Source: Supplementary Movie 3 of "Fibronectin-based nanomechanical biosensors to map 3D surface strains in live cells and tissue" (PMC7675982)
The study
The authors make a very thin, fluorescently labelled fibronectin square-lattice mesh, lay it on the surface of cells or tissues, and follow its shape by live imaging to measure surface strain.

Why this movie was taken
It is a close-up of one region of a C2C12 mouse myoblast monolayer, confluent when the mesh was applied, filmed after the medium was changed to differentiation medium (2% horse serum). Red: Alexa-555 fibronectin mesh on top of the cells (lines 10 µm wide, 100 µm spacing as designed). Green: C2C12 cells labelled with CellTracker Green. Blue is not explained for this movie; it is probably Hoechst, the nuclear dye named in the methods. Single panel, confocal microscopy, 20x objective; 3D stacks taken every 30 min, with a printed clock from 00:00 to 23:30 (hr:min). Some movie frames may be repeated or interpolated. Scale bar 50 µm.

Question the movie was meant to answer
What do the cells and the mesh lying on them do over about a day in differentiation medium, and does the mesh change shape, where and in which direction?

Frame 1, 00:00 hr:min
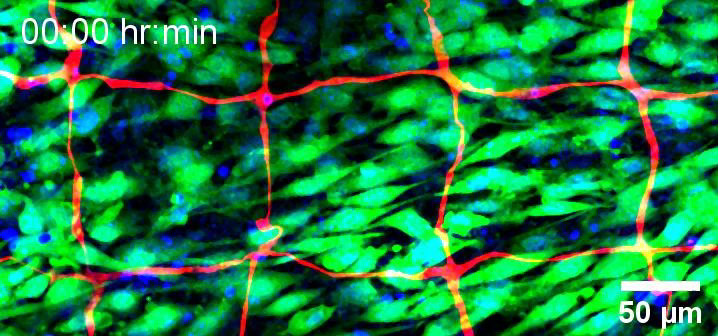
C2C12 myoblasts are mononucleated muscle precursors that crawl, pull on their surroundings through actomyosin and integrin adhesions, and align with their neighbours when crowded. In other work, lowering serum makes them leave the cell cycle, switch on muscle genes and, over days, fuse into myotubes. Here a fibronectin mesh lies on the monolayer. Integrins can bind fibronectin, so cells gripping the strands should drag and stretch them as they move, and the mesh should report surface strain without showing which molecules produce the force.

At the start of filming the layer is crowded and still looks like myoblasts: most CellTracker-filled cells are single spindles or plump polygons, and I see no clear myotubes. Order is already local, with cells in the lower central and right-hand part sharing an oblique long axis while those at the left are rounder and less aligned. Dark patches may be poorly labelled cells rather than gaps, since nuclear-type signal lies in some of them. The small, compact bright spots could be condensed nuclei of dying cells or debris.

The mesh is continuous but not a perfect lattice: its strands bend, vary in width, and one loops near a junction. Handling or early cell traction could explain this, so later strain should be judged against this frame, not the design.

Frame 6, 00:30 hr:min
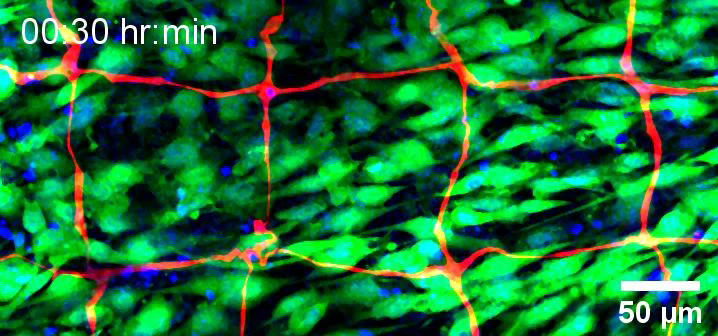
The myoblasts are already deforming the mesh, and unevenly, which suggests local traction and cell flow rather than drift alone. The upper junction right of centre shifts about 7 µm rightward while the junctions on either side of it move only 1-2 µm sideways. The edge behind it lengthens by about 4% and the one ahead shortens by about 5%, so stretch and compression sit side by side. A 3-4 µm upward shift shared by most junctions could be drift.

The larger change is at the looped junction, where the loop crumples into a compact tangle and slips leftward. The strand to its left buckles as its ends approach by nearly a tenth, while the one to its right straightens as its ends part by a similar amount. Cells gripping fibronectin through integrins probably gather slack there, although passive folding is possible.

Beneath, individual myoblasts change outline and shift within half an hour, yet the oblique alignment persists. I see no fusion, and this is too soon for differentiation to explain it; ordinary myoblast motility and contractility are enough.

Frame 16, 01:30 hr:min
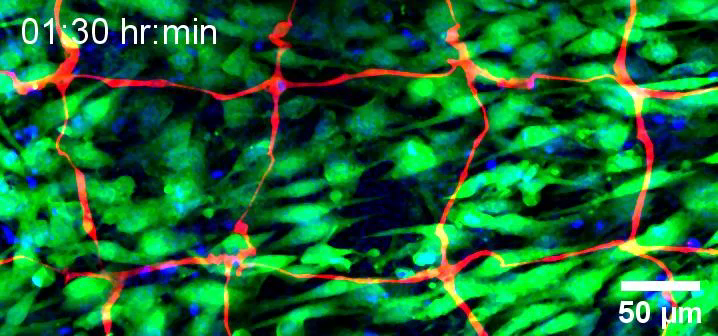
The myoblasts are now pulling apart in one place and carrying the mesh with them. In the central mesh square, cells that lay side by side at 00:30 have separated; about half of the opening has formed by 01:00 and the rest by 01:30. The cells on its left shift leftward and trail pointed tails back into the space, as a crawling cell does when its rear is slow to release. Traction winning over cell-cell adhesion would explain it. Unlike the earlier dark patches, this one has just been vacated by labelled cells, though unlabelled cells could lie within it.

The tangled junction left of the gap travels about 10 µm leftward with those cells, while the upper part of the strand on the right bows outward. The square to the left shears: its upper edge lengthens by roughly 8%, while its lower edge shortens by about a fifth and the strand between it and the gap kinks. Such opposed movements rule out drift alone and fit cells gripping the mesh locally. I still see no fusion.

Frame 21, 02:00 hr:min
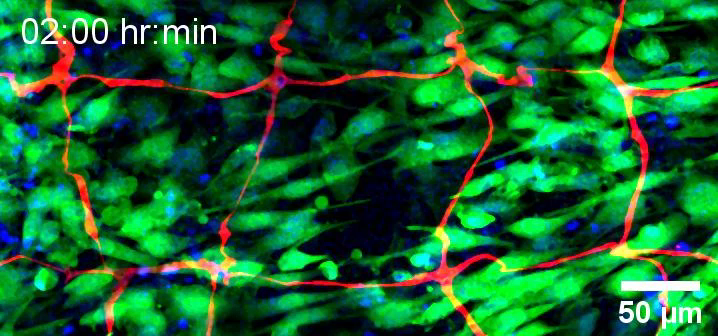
The myoblasts left of the gap keep withdrawing leftward, widening the opening and dragging the mesh with them. Their bodies shift but stay tethered by long thin tails reaching back into the space. Two brightly labelled cells at the gap's lower edge, nearly merged before, now lie apart, one tapered and one compact. This fits cell-cell contacts and rear adhesions giving way more slowly than the cells pull.

The tangled junction moves with them, roughly another 10 µm leftward and slightly down, while the junction above it stays put. The strand between them therefore straightens and its ends separate by nearly a tenth, and a compact lump in it is drawn into a spindle. Part of that extension is thus probably slack unfolding rather than fibronectin stretching. The strand to the junction's left shortens further and the one crossing below the gap lengthens.

The right-hand column also moves leftward by several micrometres, narrowing the square beside it, so contraction is not confined to the gap's left side. I still see no fusion.

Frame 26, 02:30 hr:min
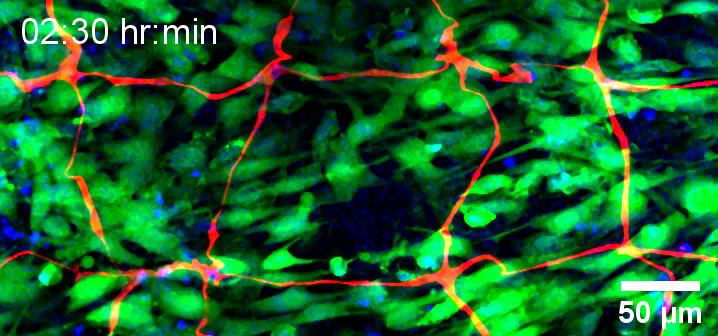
The myoblasts now shear the right-hand side of the mesh. The upper right junction moves roughly 10-15 µm leftward, while the one below it stays or edges slightly right. The strand between them loses its bow and pulls nearly straight, so slack is being taken up. The upper edge of that square shortens by about a tenth, mostly between the tangled fibronectin and the moving junction. The outer left square's upper edge shortens slightly too, as its ends approach. Leftward flow is therefore not layer-wide; neighbouring cell groups probably pull in different directions.

Around the central gap the pace slackens. The tangled junction creeps only a few micrometres further left, yet the strand above it lengthens by about 5% because its upper junction now moves up. Many long tails across the gap have shortened or disappeared, probably as rear adhesions released. The gap persists, and spaces also widen between spindles to its right, consistent with cells retracting faster than neighbours spread to refill them. I see no clear fusion.

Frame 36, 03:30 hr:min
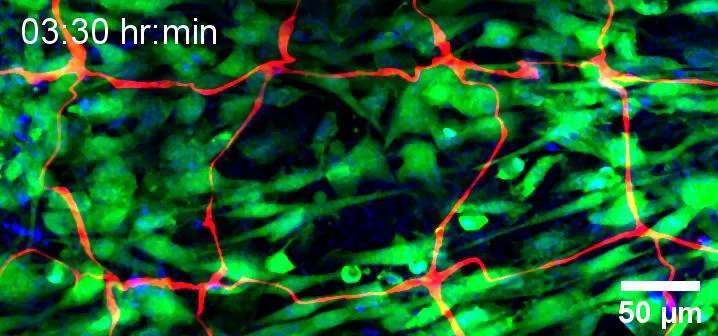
The myoblasts now stretch one side of the mesh while slack returns to the other. The right square's lower edge is extended by roughly 15% as its ends part. The right junction moves about 8 µm right and 11 µm upward at a similar pace throughout, and after 03:00 the centre junction also moves about 8 µm left. That retreat shortens the lower edge of the central square, whose strand had already sagged. Local traction in opposing directions fits better than drift.

The tangled junction's leftward run has stopped. The strand above it, previously drawn straight, buckles leftward by 03:30 with little change in end-to-end distance, so cells probably drag its middle sideways. The far-left strand's kink moves about 15 µm left. The upper right junction edges back rightward after 03:00, bending the strand below it: these strains can partly reverse.

The gap persists, crossed by slender spindles, and another space widens above it. One myoblast to its right rounds up, perhaps entering mitosis or losing adhesion. I see no fusion.

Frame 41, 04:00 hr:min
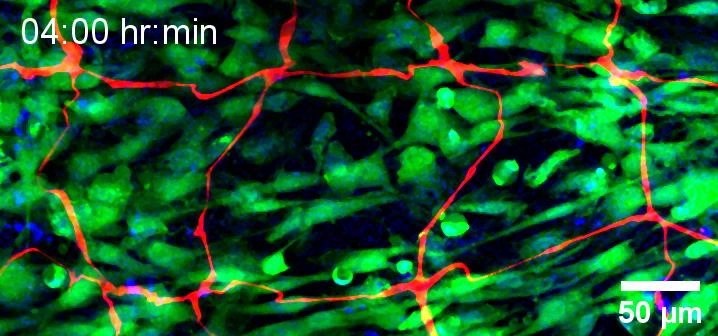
The myoblasts on the right are now stretching their mesh square along its left-right axis while shortening it across. The junction at its lower right travels roughly 11 µm right and upward as the centre junction slips several micrometres left and slightly down, so the lower edge gains about another 12%. That strand has visibly thinned and its hump flattened, consistent with real fibronectin extension plus slack take-up. The upper right junction also moves right, undoing its earlier compression, while the right-hand strand bows outward and its ends approach by about a tenth. Cells beneath shift with it, probably pulling through adhesions.

The tangled junction resumes a modest leftward drift, matched by the centre junction, so the edge between them barely changes length. The far-left strand is faint and sharply kinked but still continuous, so it carries little fibronectin at the kink without having failed.

More rounded cells appear, including one near the third upper junction, suggesting mitosis or lost adhesion. Spaces persist, and I see no fusion.

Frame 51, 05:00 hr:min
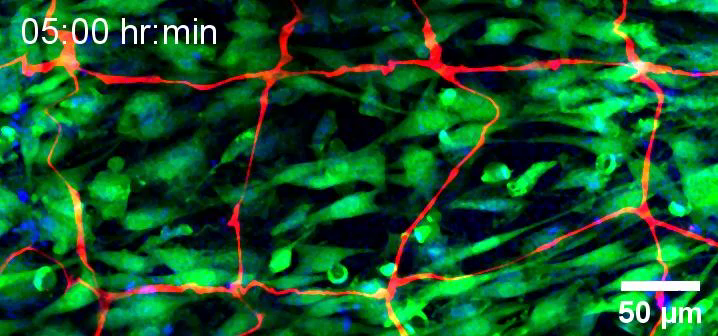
The myoblasts lose their leftward hold on the tangled junction, and the strain there reverses. The junction moves about 25 µm right, about half of it by 04:30, undoing its earlier drift, while the compact cells beside it hardly shift. That mismatch suggests adhesions released and the mesh partly recoiled, although cells pulling rightward could contribute. The strand above straightens even as its ends come closer, so its sideways pull has also eased. To the left, the crumpled lower strand is drawn nearly straight, its ends about 45% farther apart; much of this is unfolding slack.

The centre junction meanwhile moves about 18 µm left, mostly after 04:30, with a rounded cell travelling beside it. The central square's lower edge thus shortens by roughly 30%, while the edge on the junction's other side lengthens to about 170 µm, roughly a third longer than at the start. That strand is now nearly straight and has thinned in proportion, so fibronectin there is truly extended. The upper right junction moves right about 17 µm, extending its edge by nearly a fifth.

The far-left strand stays continuous and its lower kink opens. One myoblast near the right strand becomes ring-like, possibly vacuolated or dying. The gap persists, without visible fusion.

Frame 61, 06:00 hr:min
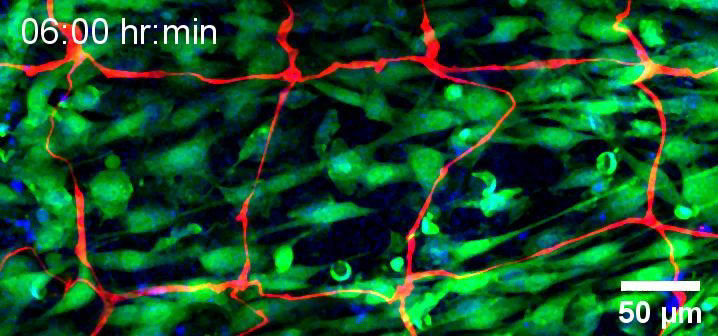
The myoblasts now squeeze the top of the central mesh square and return tension to its base. The upper junction above the gap travels about 14 µm right in two similar steps while its right-hand neighbour edges left, so the edge between them shortens by about 15% and the edge behind lengthens by roughly 8%. The strand leading down to the tangled junction tilts without clear lengthening, which indicates shear. The centre junction moves back about 9 µm right, mostly after 05:30, partly reversing its earlier retreat.

Farther right, the bowed strand is drawn into a sharp corner about 10 µm outward, suggesting that cells pull at one gripping point. The upper right junction moves some 6 µm right, mostly by 05:30, stretching that square's upper edge.

A compact cell inside the right square becomes crescent-shaped, and the ring-like cells persist without visibly dividing; this weakens mitosis and favours dying or detaching cells. Gaps persist, without visible fusion.

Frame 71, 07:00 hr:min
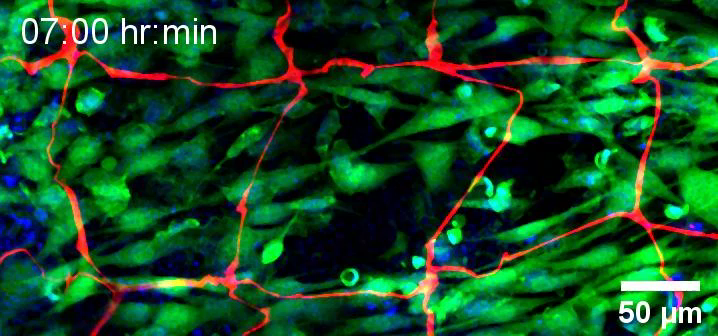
The myoblasts reverse last interval's pattern along the mesh's base: they compress the right square and extend the central one. The centre junction keeps moving right, about 15 µm at a steady pace, while the lower right junction slides some 9 µm left. The edge between them shortens by roughly 15%, and its once-taut strand kinks by 06:30, so tension there has dropped. The tangled junction moves 7-8 µm left, mostly by 06:30, lengthening the central square's lower edge by about a fifth and shortening the edge behind it.

The strand below the sharp corner straightens, mostly after 06:30, but its corner holds, consistent with a persistent gripping point.

Cells bordering the central gap withdraw and it enlarges; one drop-shaped cell trails a thin tail. A spindle in the right square crawls about 40 µm up and right along its own long axis, more than twice as far as the centre junction and against the lower right one, so cells need not carry the mesh. Ring-like bodies persist, too long for one mitosis, which favours dying or detaching cells. I see no fusion.

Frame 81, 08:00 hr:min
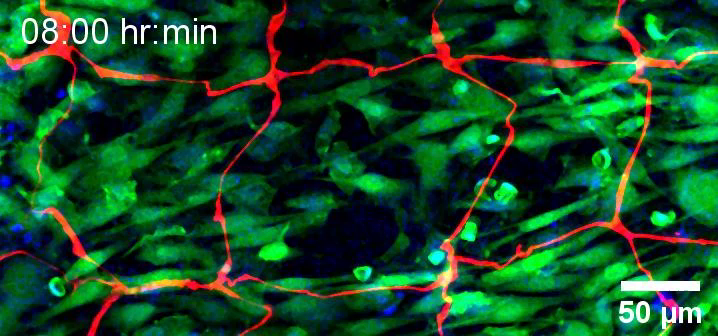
The myoblasts continue to squeeze the mesh's lower right edge while stretching the central square along both its top and base. The centre junction keeps moving steadily right, about 11 µm, as the lower right junction moves some 12 µm left, mostly by 07:30. Their shared edge shortens by nearly a fifth and its kink folds into a hook, so that strand is shedding tension. The central base gains another 10-12%.

The upper junction above the gap snaps about 14 µm back left, mostly by 07:30, and its right-hand neighbour then moves right. The edge between them extends by roughly 30%, reversing the earlier compression, while the edge behind shortens and folds. The far-left kink becomes a sharp corner displaced outward and down over a bright cell, probably a local grip; the strand just above the corner fades but still reaches it, so it may be close to failing.

The drop-shaped cell loses its tail, consistent with rear release. The gap persists, and I see no fusion.

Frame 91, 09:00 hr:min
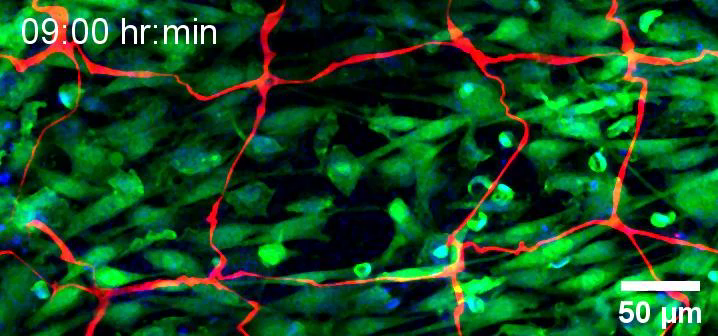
The myoblasts' pull now accompanies the failure of the far-left strand. At 08:00 its upper part still reached the sharp corner over a bright cell; by 08:30 it ends short of the lower part, a small fibronectin fragment lies apart, and the two ends stay separate at 09:00. Breakage at a thin, probably gripped point is the likely cause.

At the third upper junction, the fibronectin is drawn into an oblique band, mostly by 08:30. Its left-hand attachment rises about 9 µm while its right-hand one moves roughly 15 µm right. The strand above the gap gains about a tenth and loses its kink, whereas the next strand rightward shortens, so cells probably grip the junction's two sides and pull differently.

Along the base, the centre junction slows to about 6 µm rightward, mostly by 08:30, as the tangled junction creeps left. The central edge gains some 8% and becomes nearly straight, so its slack is largely used up.

At the gap's right border, a myoblast forms a round head on a stalk by 08:30, then its head becomes smaller and brighter, suggesting retraction. The gap narrows slightly from the left, probably by cell spreading. I see no fusion.

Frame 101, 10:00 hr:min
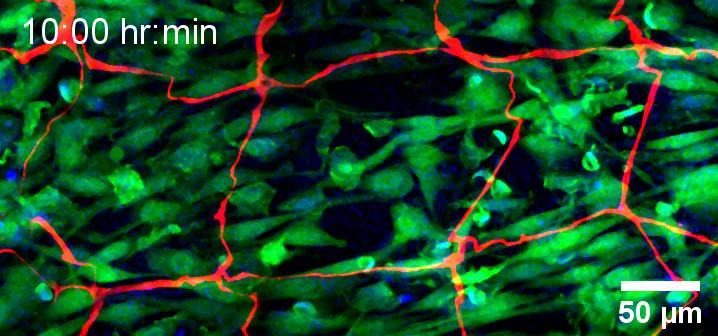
The myoblasts now begin closing the central gap. The stalked cell on its right border re-spreads into a broad body by 09:30, so its earlier retraction was temporary rather than detachment or death. Cells at the lower left and upper right also extend into the space, leaving a smaller, rounded hole, less than half its area at 09:00. Bare substrate probably invites protrusion once rear retraction slows. The space above it stays open.

The mesh strain moves to the right square. Its upper right junction travels about 6-7 µm right and the third junction's right side slips about 5 µm left, so the edge between them gains roughly a tenth. The strand below the third junction folds into a sharper double bend. The centre and lower right junctions rise about 5 and 7 µm, perhaps riding on one cell group. Left of the gap, the upper edge's sag is pulled about 20 µm left into a step, mostly by 09:30, suggesting local grip.

At the far left, the upper broken end draws back by nearly 20 µm, mostly after 09:30, as a severed strand still pulled from above would.

Near the right strand, a compact cell narrows to a rod beside a small round body, possibly fragmentation. I see no fusion.

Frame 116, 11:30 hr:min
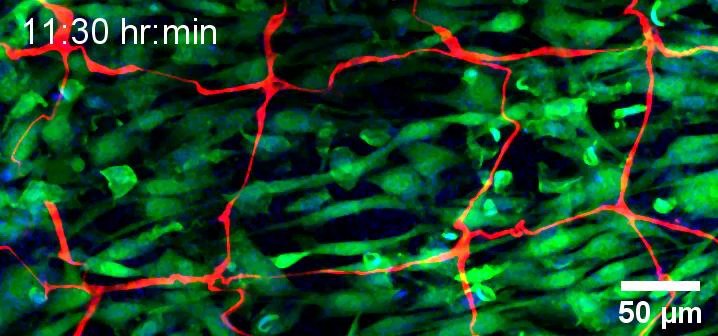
The myoblasts now reshape the central gap more than they close it. The re-spread cell on its right withdraws toward the centre junction by 11:00, while long spindles stretch along the gap's upper and lower borders, turning the round hole into a slit without clearly reducing the open area of the square. Elongation along neighbours probably guides this; it could precede differentiation, but ordinary motility suffices and I see no clear fusion. The space above also narrows.

The central base sags by 10:30, then is drawn nearly straight by 11:30 as its ends part about 7%. To its right, the folded strand crimps into a compact tangle as the centre junction moves right and upward. The step in the upper left edge shifts right and that strand thins, while a new step forms right of the upper junction. The upper right strand loses its bend after 11:00, perhaps through grip release.

At the far left, the broken ends draw farther apart to more than 20 µm by 11:00, mainly because the upper one keeps retreating upward. This fits release of strand tension after the break.

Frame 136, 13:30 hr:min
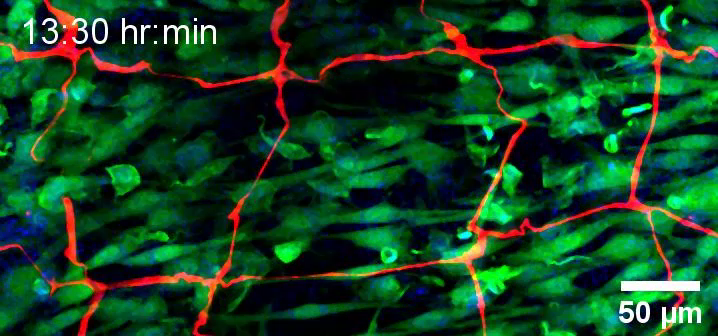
The myoblasts now pull slack out of the long-tangled junction and sharpen a new grip point above it. The tangle opens mostly between 12:00 and 12:30, as the fibronectin strand below swings left and straightens. The junction itself hardly moves, so this is mainly unfolding of crumpled mesh. The strand above, meanwhile, kinks about 15 µm rightward, mostly by 12:30, next to a hook-tailed cell that may be pulling it. Its upper junction moves only about 6 µm right and 7 µm up, so whole-mesh drift cannot explain the kink.

The centre junction moves about 8 µm right, stretching the central base by roughly 6%. The lower right junction follows by a similar amount, so the edge between them barely changes. At the far left, both broken ends shift right with the cells beneath and stay apart, the upper one curled into a hook, so neither carries load across the break.

Spindles in the central square now lie closer to left-right, the open spaces there shrink, and the space right of the sharp corner narrows, probably by cell spreading. I see no clear fusion.

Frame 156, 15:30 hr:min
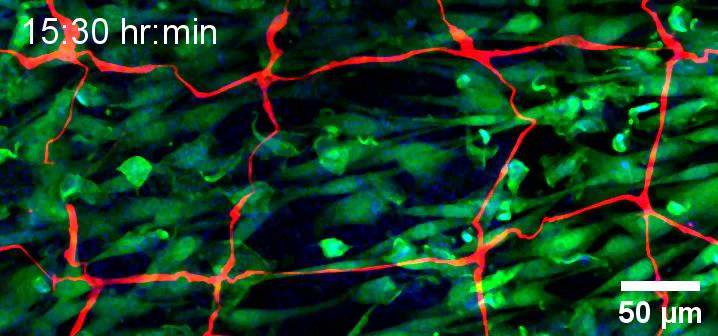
The myoblasts tear the central gap open again, so the narrowing by elongated spindles was temporary. A long cell spanning the square loses its leftward extension around 14:30, trails a pointed tail, then gathers into a broad body to the right by 15:00. A compact cell below also travels about 27 µm right, mostly after 14:30. Release of left-side adhesions under tension is the likely cause, and spindles that separate this way had presumably not fused.

Above, the cells stretch the square's upper edge by about 12%: its left junction moves steadily some 9 µm left as the third junction moves about 5 µm right. The step between them straightens, so some of this is slack. To the right, the crimped strand unfolds as the lower right junction moves right and up.

The strand left of the gap instead slackens: its ends approach by about 5%, and its middle bows leftward by 15:30. The far-left break persists. I see no clear fusion.

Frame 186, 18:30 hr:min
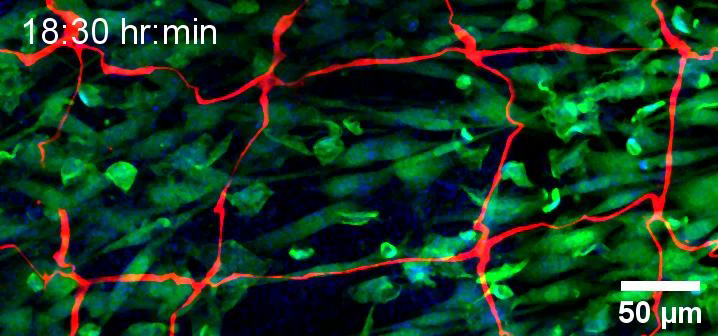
The myoblasts first tighten, then relax the mesh's lower right corner. Its junction travels about 15 µm right, mostly by 16:00, flattening the strand behind it. After 17:00 the outgoing strand on the far side sags into a hook, the strands behind and below bend, and the junction slips back several micrometres. This order fits loss of pull from cells farther right, although cells pushing slack inward could contribute.

On the left, the kink above the long-tangled junction vanishes by 16:00, so the grip point I proposed there was short-lived. After 17:00 that junction moves about 10 µm left and the strand below swings farther, extending the central base by 7-8%. The layer opens below that base at the same time, suggesting cells there withdrew with the mesh. The far-left break persists.

A compact body leaves the central strand and moves about 30 µm right, mostly after 17:00, without dragging the fibronectin. The central gap stays open, and I see no clear fusion.

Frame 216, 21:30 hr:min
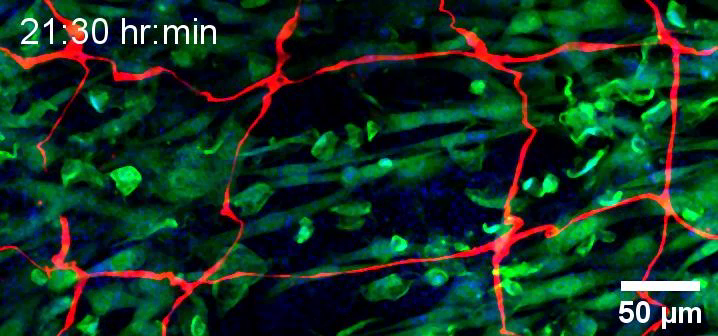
The myoblasts now stretch the central square's base from both ends. The centre junction moves about 11-12 µm right, mostly after 19:30, while the long-tangled junction moves roughly 6 µm left. The edge between them gains about 12% while staying nearly straight, consistent with real fibronectin extension; the edges outside it shorten, the right one folding into a hook, so slack passes to its neighbours.

Left of the gap, the taut lower strand kinks some 12-15 µm rightward between 19:30 and 20:00, then stays bent beside a broad, flat cell that may be gripping it. The lower right sag is gone by 19:00, so that slack was brief.

The central spindles look narrower and the gaps remain open. In the right square, a compact cell resolves into two bodies by 20:30: division, fragmentation or separating overlapped cells could explain this. Nearby, a polygonal cell narrows to a bright rod, probably detaching or dying. The far-left break persists, and I see no clear fusion.

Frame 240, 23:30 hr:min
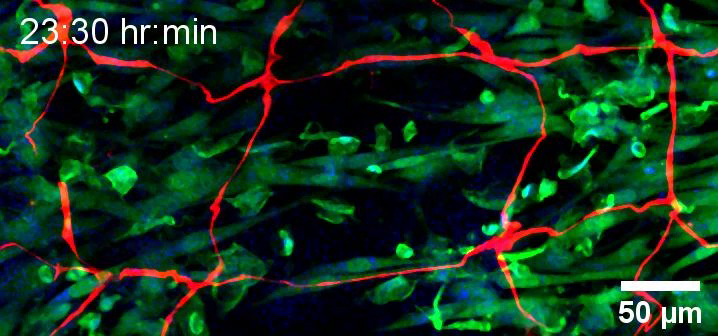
The myoblasts withdraw further from the central gap and end the day still rearranging the mesh. On the gap's upper right, a bundle of spindles pulls its leftward ends back by 22:30 into a fan, while the strand beside it bows some 6-10 µm rightward and its double bend smooths into an arc. This fits cells dragging the fibronectin as they retract. Open space now takes up close to half of the central square, its largest share of the day. Compact bodies move without deforming a strand and not all the same way: those in the upper part go about 8-24 µm right, those lower down about 10 µm left.

Left of the gap, the kink straightens by 23:00 although the broad, flat cell remains, so the grip I proposed there was at most temporary. The central base bends sharply beside the centre junction after 22:30, suggesting lost tension, while the strand below swings right. At the far left, the top of the lower broken piece springs about 18 µm upward between 22:00 and 22:30 as its crumpled root unfolds and its lower junction swings right, so release of folded slack is as likely as a new pull.

After 23.5 h, strain remains local and partly reversible, and I see no clear myotubes.

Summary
C2C12 myoblasts crawl, hold neighbours and probably grip fibronectin through integrins, so uneven pulling deforms the mesh on top of them. Strand shape alone does not give force, because slack can unfold without stretch. Deformation began by 00:30. A gap opened in the central square from 01:00 as cells withdrew, carrying a tangled junction leftward until about 04:00. That junction moved back by 05:00, implying released adhesions, recoil or opposing traction, while the centre junction slid left, shortening the central base and stretching the right one. From about 06:00 the centre junction slid mostly right for the rest of the day, roughly 60 µm, handing length from the right base to the central one. The far-left strand broke between 08:00 and 08:30 at a thin, sharply bent point; its ends drew apart and never rejoined. Spindles narrowed the gap by 11:30 to 13:30, then retracted, reopening it by 15:30; it was widest at the end. From 18:30 to 21:30 the base lengthened further. CellTracker signal dimmed throughout, leaving bright compact bodies more and more prominent. I see no clear fusion or myotubes, as expected if fusion is frequent only after about two days in differentiation medium (PMC1971230).

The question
The movie answers it partly. The cells keep moving and open gaps, and the mesh clearly changes shape, locally and partly reversibly. Comparing 00:00 with 23:30, the central square stretches mainly left-right: its base by roughly 55-60% between junctions, its top by about 20% and its area by more than half. The base strand stays nearly straight while its label per length falls by about the same proportion, so most of this is real fibronectin extension. The base to its left shortens by about 45%, and the right base by about a tenth. The strand left of the gap spans some 40% more, including unfolded slack. At 05:00 the pattern was opposite: the right base was about a third longer than at the start and the central base a fifth shorter, so direction varies with time. The region was chosen for its large strain; the authors' map of the whole layer shows stretched and shrunken squares side by side, so it is not typical. A single region without an inhibitor, a growth-medium control or a fusion marker cannot link this strain to differentiation.

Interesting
First, the layer fails to keep its central gap closed. Cells in that square turn only slightly, from about 15 to about 8 degrees off the left-right axis, toward the mesh's main stretch, and are no more aligned with one another than at the start; the right square becomes less ordered. Confluent C2C12 layers behave as contractile, aligned sheets (PMC10019763), so contractility may outcompete cell-cell adhesion. I am confident of the gap, moderately of the small rotation, and unsure of the cause. Low-dose blebbistatin, cadherin imaging and orientation maps, with and without mesh, would test this.

Second, bright compact and ring-like bodies increase, most clearly after 18:30. They could be dying or detaching cells after serum reduction, or reflect imaging stress; those that persist as rings for hours are not in mitosis. Dimming of the spread cells exaggerates the increase, which I think is real; their identity is unknown. Annexin V, caspase and phospho-histone H3 staining, with unimaged and high-serum controls, would separate these.

Third, the far-left strand fails where it is thin and bent over a cell, and elsewhere compact cells move without dragging fibronectin. Cells may load the mesh at few, transient grips until a weak strand fails. I am confident of the break, not of what pulled it. Labelled paxillin or integrin imaged in 3D, integrin blocking and a cell-free mesh would test it.

